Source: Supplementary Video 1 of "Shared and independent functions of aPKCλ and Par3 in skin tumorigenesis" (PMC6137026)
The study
The authors delete aPKCλ, Par3 or both in the mouse epidermis and apply two-stage chemical skin carcinogenesis: the carcinogen DMBA, which commonly mutates Ras genes, then repeated TPA, which drives proliferation and inflammation. They examine growth, cell survival and inflammation at different stages.

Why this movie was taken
It belongs to a pair (Videos 1 and 2) that brings the question into culture. Keratinocytes are transfected with oncogenic HRasV12 and exposed to TPA, to imitate the mouse treatment. The text cites both videos together for aPKCλ-knockout cells; the individual legend is not available, so it is unsure whether this one shows control or aPKCλ-knockout cells. It is a single greyscale panel that looks like transmitted light, with no visible fluorescent marker, so transfected cells cannot be told apart by colour. There are 107 frames; frame interval, duration and scale are not known, and no clock or scale bar is visible.

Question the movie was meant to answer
What happens to individual keratinocytes over the film: do they stay spread, move, divide or die, and how many do each?

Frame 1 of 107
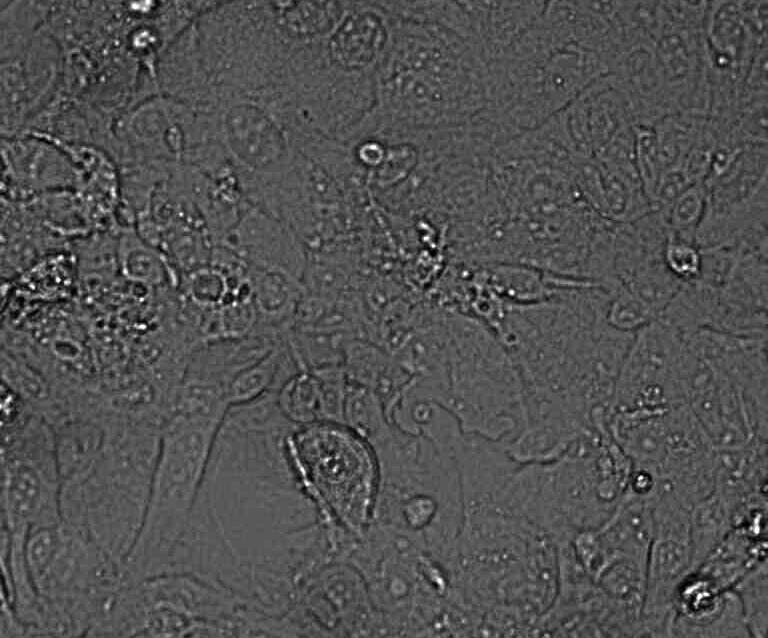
The system is a crowded sheet of mouse keratinocytes, the epidermal cells that grip a substrate through adhesions and each other through junctions. Some should carry HRasV12, which is locked on and drives growth through the MAPK and PI3K pathways. TPA mimics diacylglycerol and so activates conventional and novel PKCs; aPKCλ lacks diacylglycerol responsiveness and works instead with Par3 in polarity, junction and survival signalling. The film asks whether cells under this combined drive stay spread, move, divide or die. Whether these cells have or lack aPKCλ is not known, and no marker identifies the transfected ones.

At the start most cells are well attached and flattened, so thin that their edges barely show, with oval nuclei and nucleoli visible in many. The population is already uneven. A thicker cell below the centre has a sharp, arched border, probably because it is less spread or is lifting its margin. Near the centre a spindle-shaped cell extends a long process beside a cluster of granules, and cells on the left are packed with granules and vacuoles, which suggests stress, differentiation or uptake of debris. The few compact, refractile bodies could be dying cells, remnants or cells rounding for mitosis; one frame cannot decide, and none shows clear mitotic chromosomes.

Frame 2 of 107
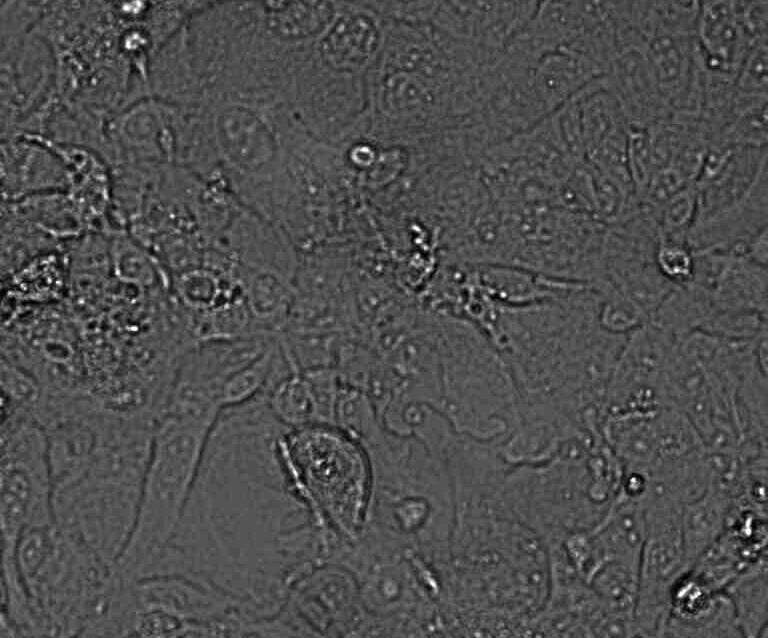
The sheet keeps its attachments over this interval: no cell visibly rounds up, divides, blebs or detaches. Nearly all the cells are displaced together in the same direction, so this is a shift of the field, not migration, and only movement relative to neighbours should count as motility.

The thick cell keeps its arched border and tapered end, so it is neither flattening nor letting go yet. The spindle-shaped cell holds its long process, and the granular cells on the left retain their large vacuoles, which are therefore not fleeting. The compact refractile bodies also stay compact, which leaves death, debris and mitotic rounding unresolved.

The thin, scalloped margin above and to the right of the thick cell does change its folds slightly. This is probably actin-driven ruffling, where Rac-dependent polymerisation pushes the membrane out and it folds back. Ras and PKC signalling can promote such ruffling in other cells, but one step cannot show that they cause it here.

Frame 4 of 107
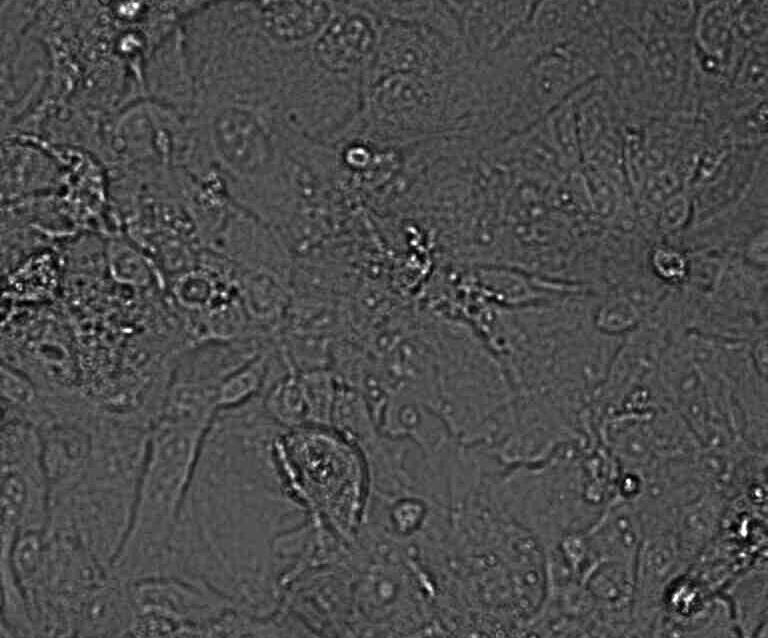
The sheet is still in its attached, spread state, and the activity I can see is at a cell edge rather than in cell fate. The thin, scalloped margin above and to the right of the thick cell loses its deepest folds and becomes shallower and fainter, while its stretch farther from that cell stays distinct. This supports the earlier reading of a ruffling lamella: actin branching probably lifts folds that then collapse or spread back onto the substrate. A slight softening of focus may exaggerate the fading.

The thick cell keeps its arch and taper, so its adhesions still hold. The spindle-shaped cell keeps its long process and neighbouring vacuoles, without clear advance or retraction once the shared field shift is discounted. No cell visibly divides or dies, and the compact refractile bodies remain unresolved.

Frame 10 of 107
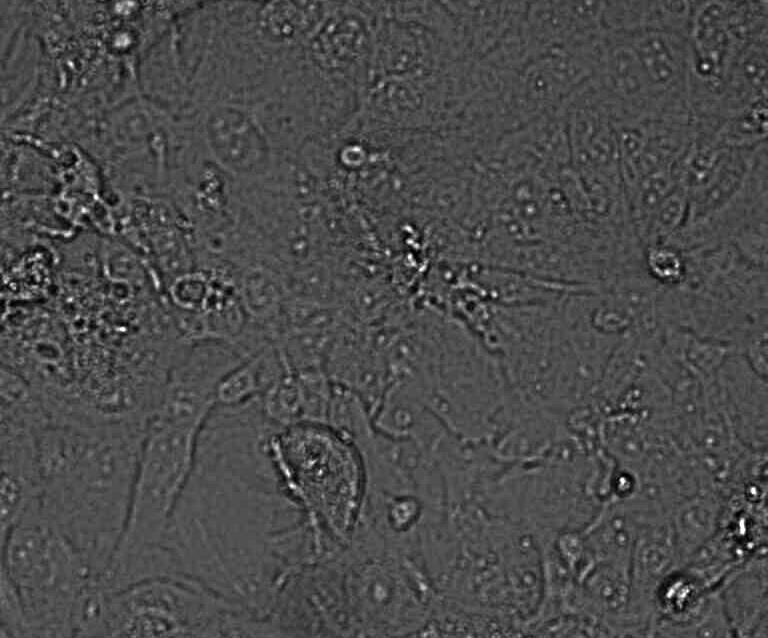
The sheet stays attached while a few cells appear to rework their thin edges. Beside the thick cell, the flat lamella to its upper right gains a clearer, angular border near that cell, and its farther stretch refolds instead of vanishing. Folding in both directions fits repeated actin-driven ruffling, with no net advance I can measure.

The spindle-shaped cell looks slimmer: the outline of its body fades gradually until mainly a thin, straight process stands out. It may be flattening or drawing its sides in along that axis, but its tip barely gains ground against its neighbours. Nuclei and the long diagonal border among the flat cells fade too, so defocus could account for part of this.

The thick cell still holds its arch and taper. The compact refractile bodies neither divide, respread nor fragment, so nothing yet supports mitosis, although without a frame interval that is weak evidence. I see no division or new death.

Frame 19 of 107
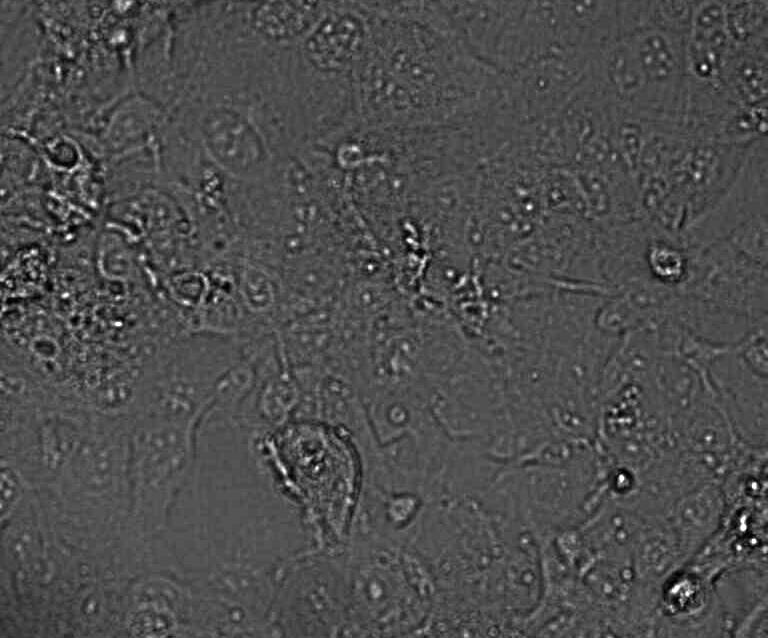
The vacuolated cells on the left are now reorganising both their internal compartments and their contacts. A small vacuole at the upper edge of one cell becomes a larger, clearly rimmed one early in the interval and then persists, which suggests swelling or fusion of endocytic compartments. Ras-driven macropinocytosis can produce such vacuoles in other cells, but stress could too, and this cell's HRas status is unknown.

The same cell then separates from the beaded strand beside it: their junction thins and a gap opens, while the strand's near end bends and its far end stays by the ringed vacuole. Actomyosin tension is probably pulling a weakened contact or retraction fibre apart. This is local rearrangement, not evidence of death.

The spindle-shaped cell's process now reaches slightly farther toward the compact cell beyond it, and the granules near its base regroup, so modest extension is plausible. The thick cell keeps its arch. I see no division or cell loss.

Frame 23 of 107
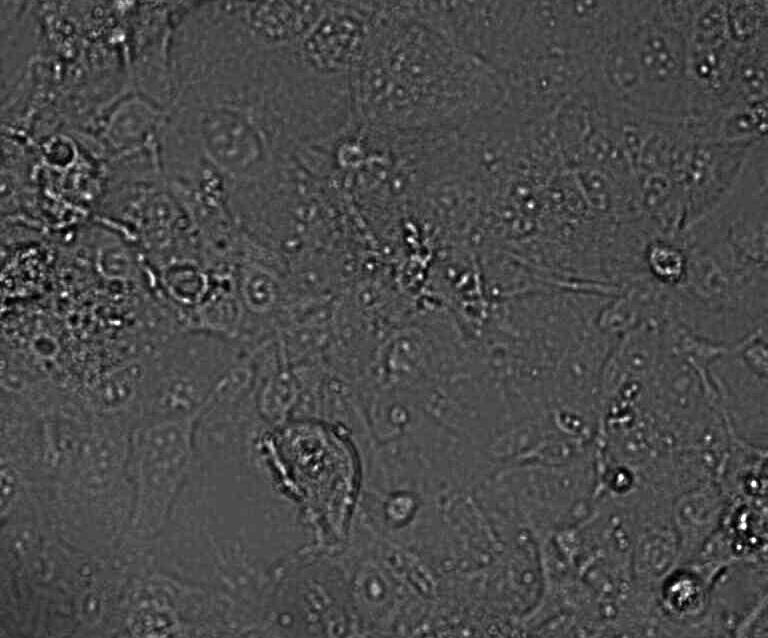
The vacuolated cells on the left keep remodelling, and the separation I described last time proves reversible. The beaded strand straightens and its near end comes back to the granular cell's edge, almost closing the gap by the middle of the interval, and it stays there. It is probably a flexible retraction fibre or thin process under changing actomyosin tension, so "pulling apart" was too strong.

At its far end, the ringed vacuole goes from small and angular to larger and rounder, mostly over the later steps. Fluid uptake, fusion or osmotic swelling could each do this; without a marker, I cannot assign it to Ras-driven macropinocytosis.

Just beyond the thick cell, a small three-cornered body rounds off, as if releasing its points of attachment, but it is too small and featureless to call mitosis or death. The lamella above it loses its angular folds again, consistent with cyclic ruffling. The thick cell holds its shape, and I see no division or cell loss.

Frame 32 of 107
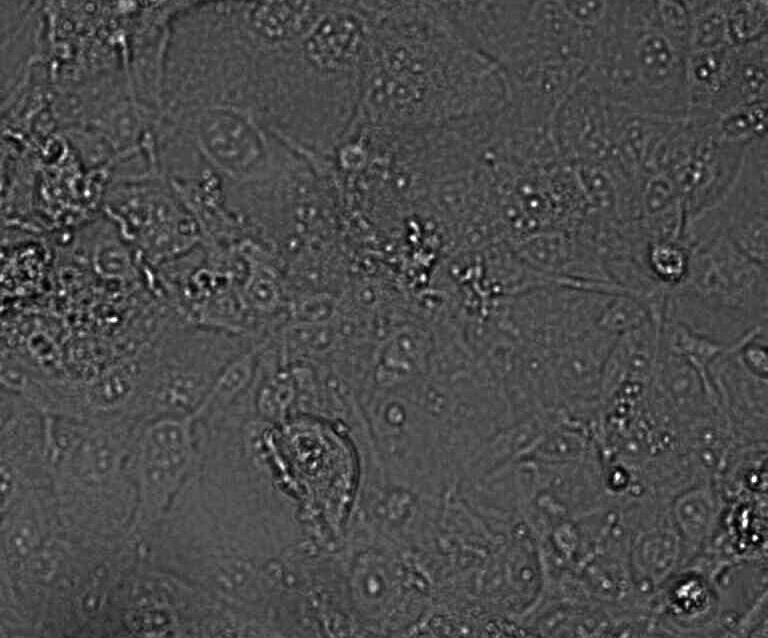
The large ringed vacuole at the far end of the beaded strand collapses. Its rim opens to a lower arc early in the interval, flattens, and is gone about a third of the way through, while the tight cluster of small granules beside it stays. Such quick loss after growth suits a fluid-filled compartment that empties, as macropinosomes can in other cells, though a membrane fold relaxing could look similar. The separate vacuole at the upper edge of the granular cell also shrinks, but more slowly.

The small rounded body beyond the thick cell flattens. It loses its bright, dark-rimmed border step by step and leaves an oval patch in the same place, holding several dots like the nucleoli of neighbouring cells. This is the opposite of rounding for mitosis: a compact cell or thickened patch is probably settling down, although a change of focus depth is possible.

The compact refractile body nearest the central granules is dimming too, but it keeps its ring. The strand kinks and a gap reopens at the granular cell, so tension there still fluctuates. The thick cell holds, and I see no division or clear death.

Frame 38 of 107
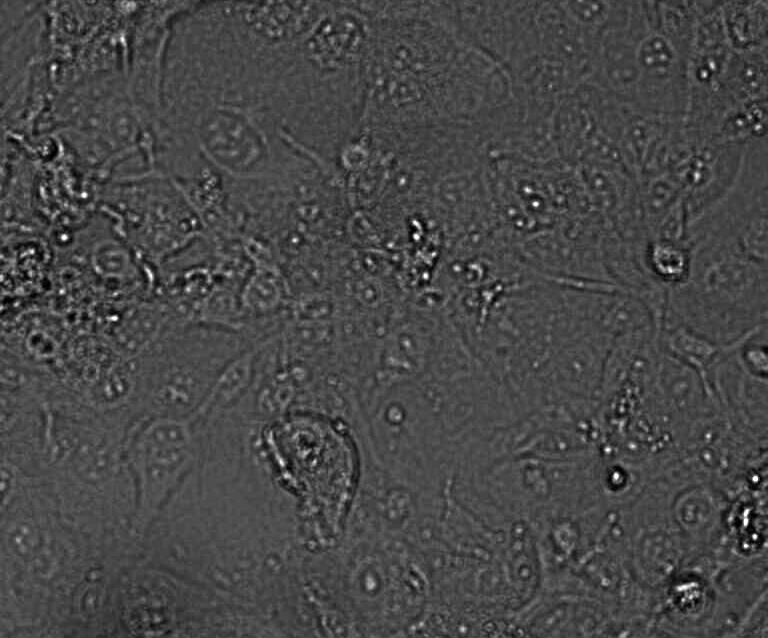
The sheet keeps its cell count and attachments while cells move cargo inside them. In the cell beside the beaded strand, the tight granule cluster left when the ringed vacuole collapsed loosens early into a row, which later bows into an arch next to an oval nucleus that is now clearer. The granules keep their sharp outlines and stay near that nucleus, so these are probably vesicles redistributed by microtubule motors or by a change in cell shape, rather than lost; no large vacuole re-forms. The bright granules near the spindle-shaped cell regroup too.

That cell's process gains no further ground toward the compact cell, and its far end looks fainter, so the slow extension I favoured has at least paused. The flat cells beyond the thick cell refold their margins, and a thin, branched fold or retraction fibre sharpens there, consistent with continued edge remodelling.

The strand stays kinked, with its gap still open. The thick cell holds its arch, and the refractile bodies stay compact. I see no division or clear death.

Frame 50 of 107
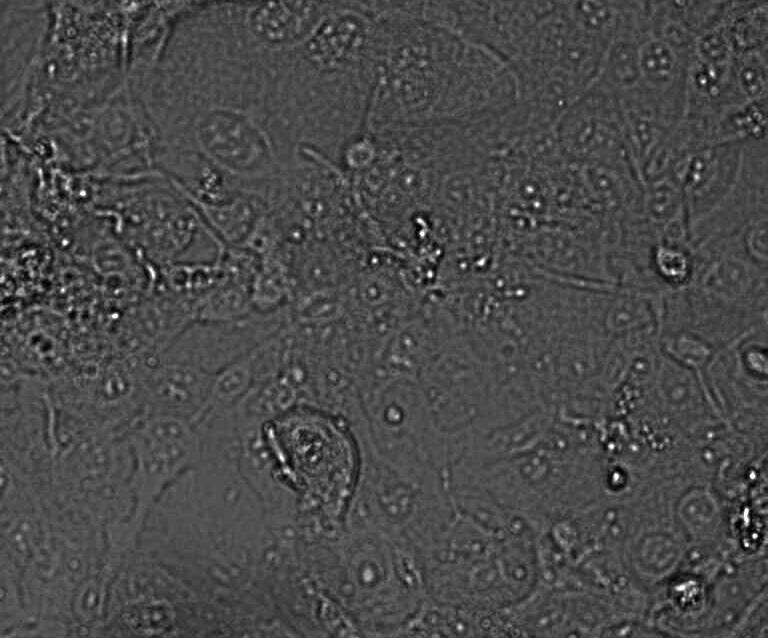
The flat and vacuolated cells are putting tension through their edges. Above the beaded strand, a faint margin becomes a long, taut, straight border by the end of the interval. A free edge or retraction fibre straightening this way probably carries actomyosin contraction between fixed adhesions. In the flat cell to the left of the thick cell, two margins converge beneath the nucleus and the funnel between them lengthens, as if its far side is being drawn out into a tail.

The granular cell at the strand's upper end is losing its large vacuole, whose dark lumen is by now much smaller and filled with granules, which suggests emptying. The largest refractile body loses the granular strap that joined it to a bright neighbouring cluster, while a smooth margin appears along its side. The body itself stays compact, so this is changing contact and not respreading.

Granules near the spindle-shaped cell's base spread into a loose row. The thick cell keeps its arch, but its tapered end grows shorter and fainter, by slight retraction or a focus change. I see no division or clear death.

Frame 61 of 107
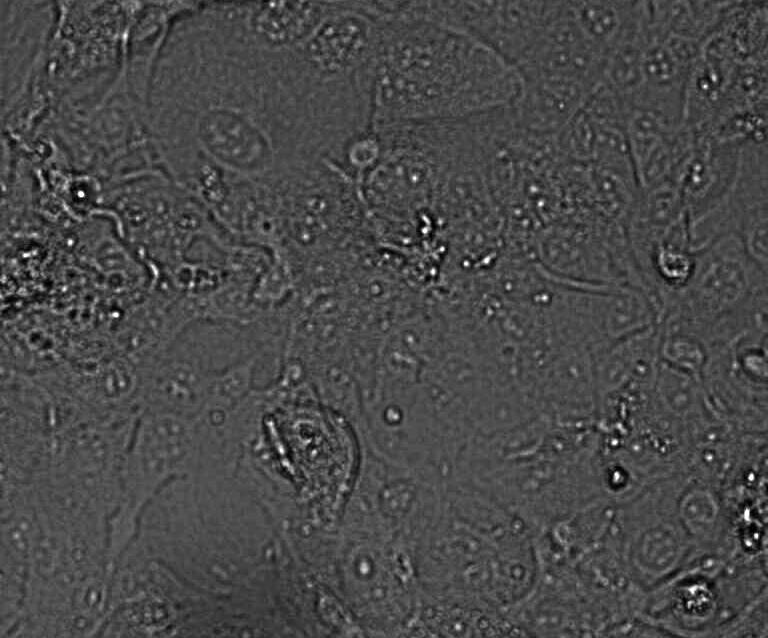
The flat cell to the left of the thick cell draws its far side into a three-cornered process. Its two margins bow inward until, by the end of the interval, they enclose a clear triangular head and a tail running to a bright granule. Cortical contraction between remaining adhesions would shape a cell this way, though neighbours spreading over it could add to the effect.

The taut border above the beaded strand slackens into a wavy line, and its far end hooks around the neighbouring granules. Contraction along it has probably dropped, or an anchor has shifted, so that border was only a temporary state.

At the strand's other end, a bright point at the edge of the granular cell gains a dark surround abruptly just past mid-interval and becomes a refractile sphere. It could be a vacuole, a lipid droplet or a bleb; alone, it does not show that a cell is dying. A tiny ringed body wanders toward the thick cell across apparent cell borders, so it is probably loose debris.

The spindle-shaped cell's process bows and lengthens, consistent with renewed extension. The thick cell's arch persists. I see no division or clear death.

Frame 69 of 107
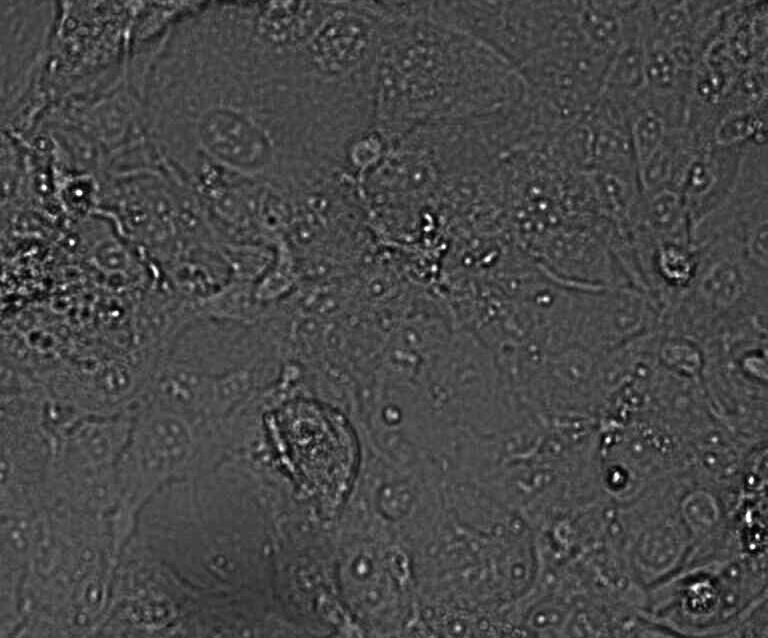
The sheet keeps turning over its edges and internal cargo without a visible change in cell fate. Beyond the strand, the slackened, hooked margin fades into a broader, softer fold late in the interval, and the granule row beside it loosens. The cell is probably spreading or refolding that edge as tension drops, carrying vesicles with it. The lower granular cell keeps its vacuoles, so stress or uptake remain possible. The granules above the small dark body string out into a chain, consistent with vesicle redistribution. The flat cell's three-cornered process keeps its head and tail.

The tiny ringed body keeps drifting past the thick cell and over its flat neighbours, strengthening the debris reading.

The thick cell keeps a sharp arch and its upper rim looks firmer again, which weakens my suggestion that it was flattening. The spindle-shaped cell's process gains no clear ground. The refractile sphere's dark surround shrinks over the first steps and then holds, so the sphere has neither burst nor spread into blebbing along the cell. I see no division, detachment or clear death.

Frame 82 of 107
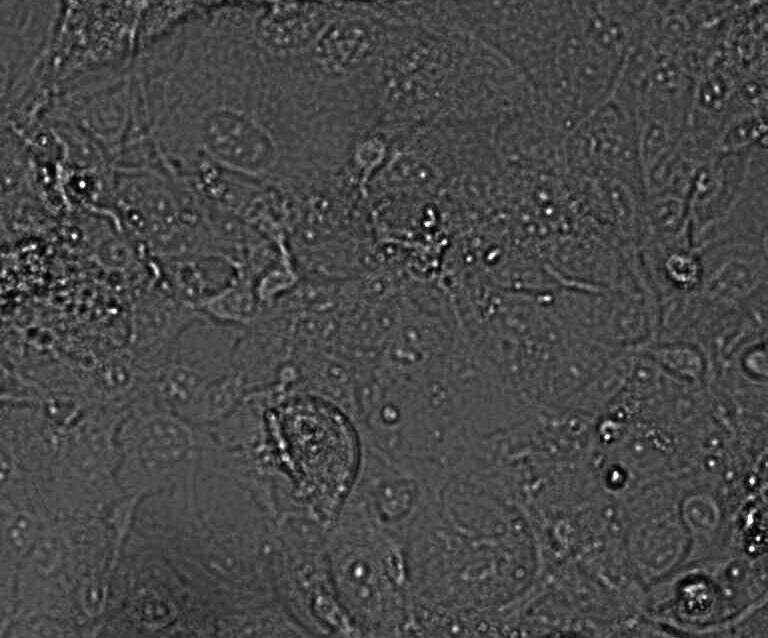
The sheet is reshaping its free edges, most clearly in the flat cell down and to the left of the thick cell. Its three-cornered process, already outlined with its tail, slims as one corner draws in, and small bright points line its flank around mid-interval; the tail then stands out as a narrow double-edged strip. The process does not advance, so the cell is more likely contracting its sides and leaving a tail on remaining adhesions than extending forward. A blurred shadow drifts across this area, so some change in contrast may be optical.

Below the strand, a three-cornered membrane and the branched piece next to it sharpen from mid-interval, as if lamellae are folding or tightening between anchor points. A thin strand emerges at the thick cell's upper end, a possible retraction fibre, while its arch persists. Below its tapered end, the border of a broad, faint neighbour darkens and starts to shift inward.

The chain of vesicles above the small dark body breaks up, leaving a few bright granules close to that body. The compact cell shows a thicker stalk yet does not spread. I see no division, detachment or clear death.

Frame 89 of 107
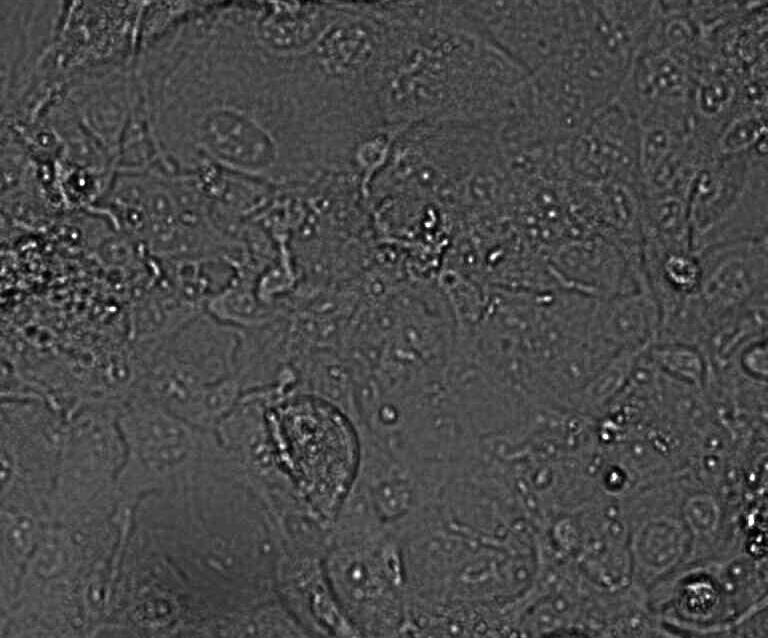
The flat cells around the thick cell are tightening and redrawing their edges. The triangular process slims progressively, its head shrinking to a narrow knob on a thin tail that does not advance. This favours sides drawn in by actomyosin, leaving a retraction tail on remaining adhesions, over forward extension. The neighbour below the thick cell's tapered end narrows as well, by about a fifth, as its border shifts steadily inward and darkens. A cell thickening as it draws in its sides would look like this.

Near the triangular process, a faint border beside one nucleus sharpens into a dark, curved line, probably a margin folding or thickening under tension, since the nucleus beside it does not sharpen comparably. The long, shallow border running to the thick cell fades in its middle for a few steps and is partly traceable again by the end; such a brief loss is better read as changing contrast than as retraction. The three-cornered membrane becomes fuller and more sharply rimmed, and fine lines tauten above the beaded strand, so tension there keeps returning.

The thick cell keeps its arch, and the lower granular cell keeps its vacuoles. I see no division, detachment or clear death.

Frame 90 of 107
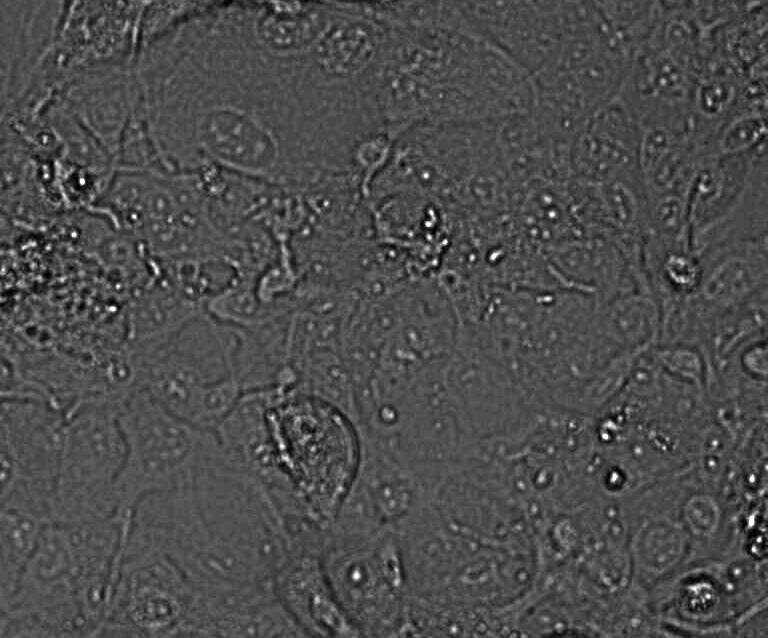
The sheet holds steady over this single step: the thick cell keeps its arch, beaded flank and tapered end, the triangular process keeps its slim tail, and the granular cells keep their vacuoles. No cell rounds up, divides or detaches.

What does change is how well the thinnest margins can be seen. To the left of the thick cell, the long, shallow border is clearer toward that cell, and a faint, straight line appears above the small knob at its upper end. A large blurred shadow over the cells nearby vanishes in the same step, so this is more likely recovered image contrast, as something out of focus leaves the light path, than lamellae re-forming together.

The clearer view shows the flat cells there still spread and in contact along that border.

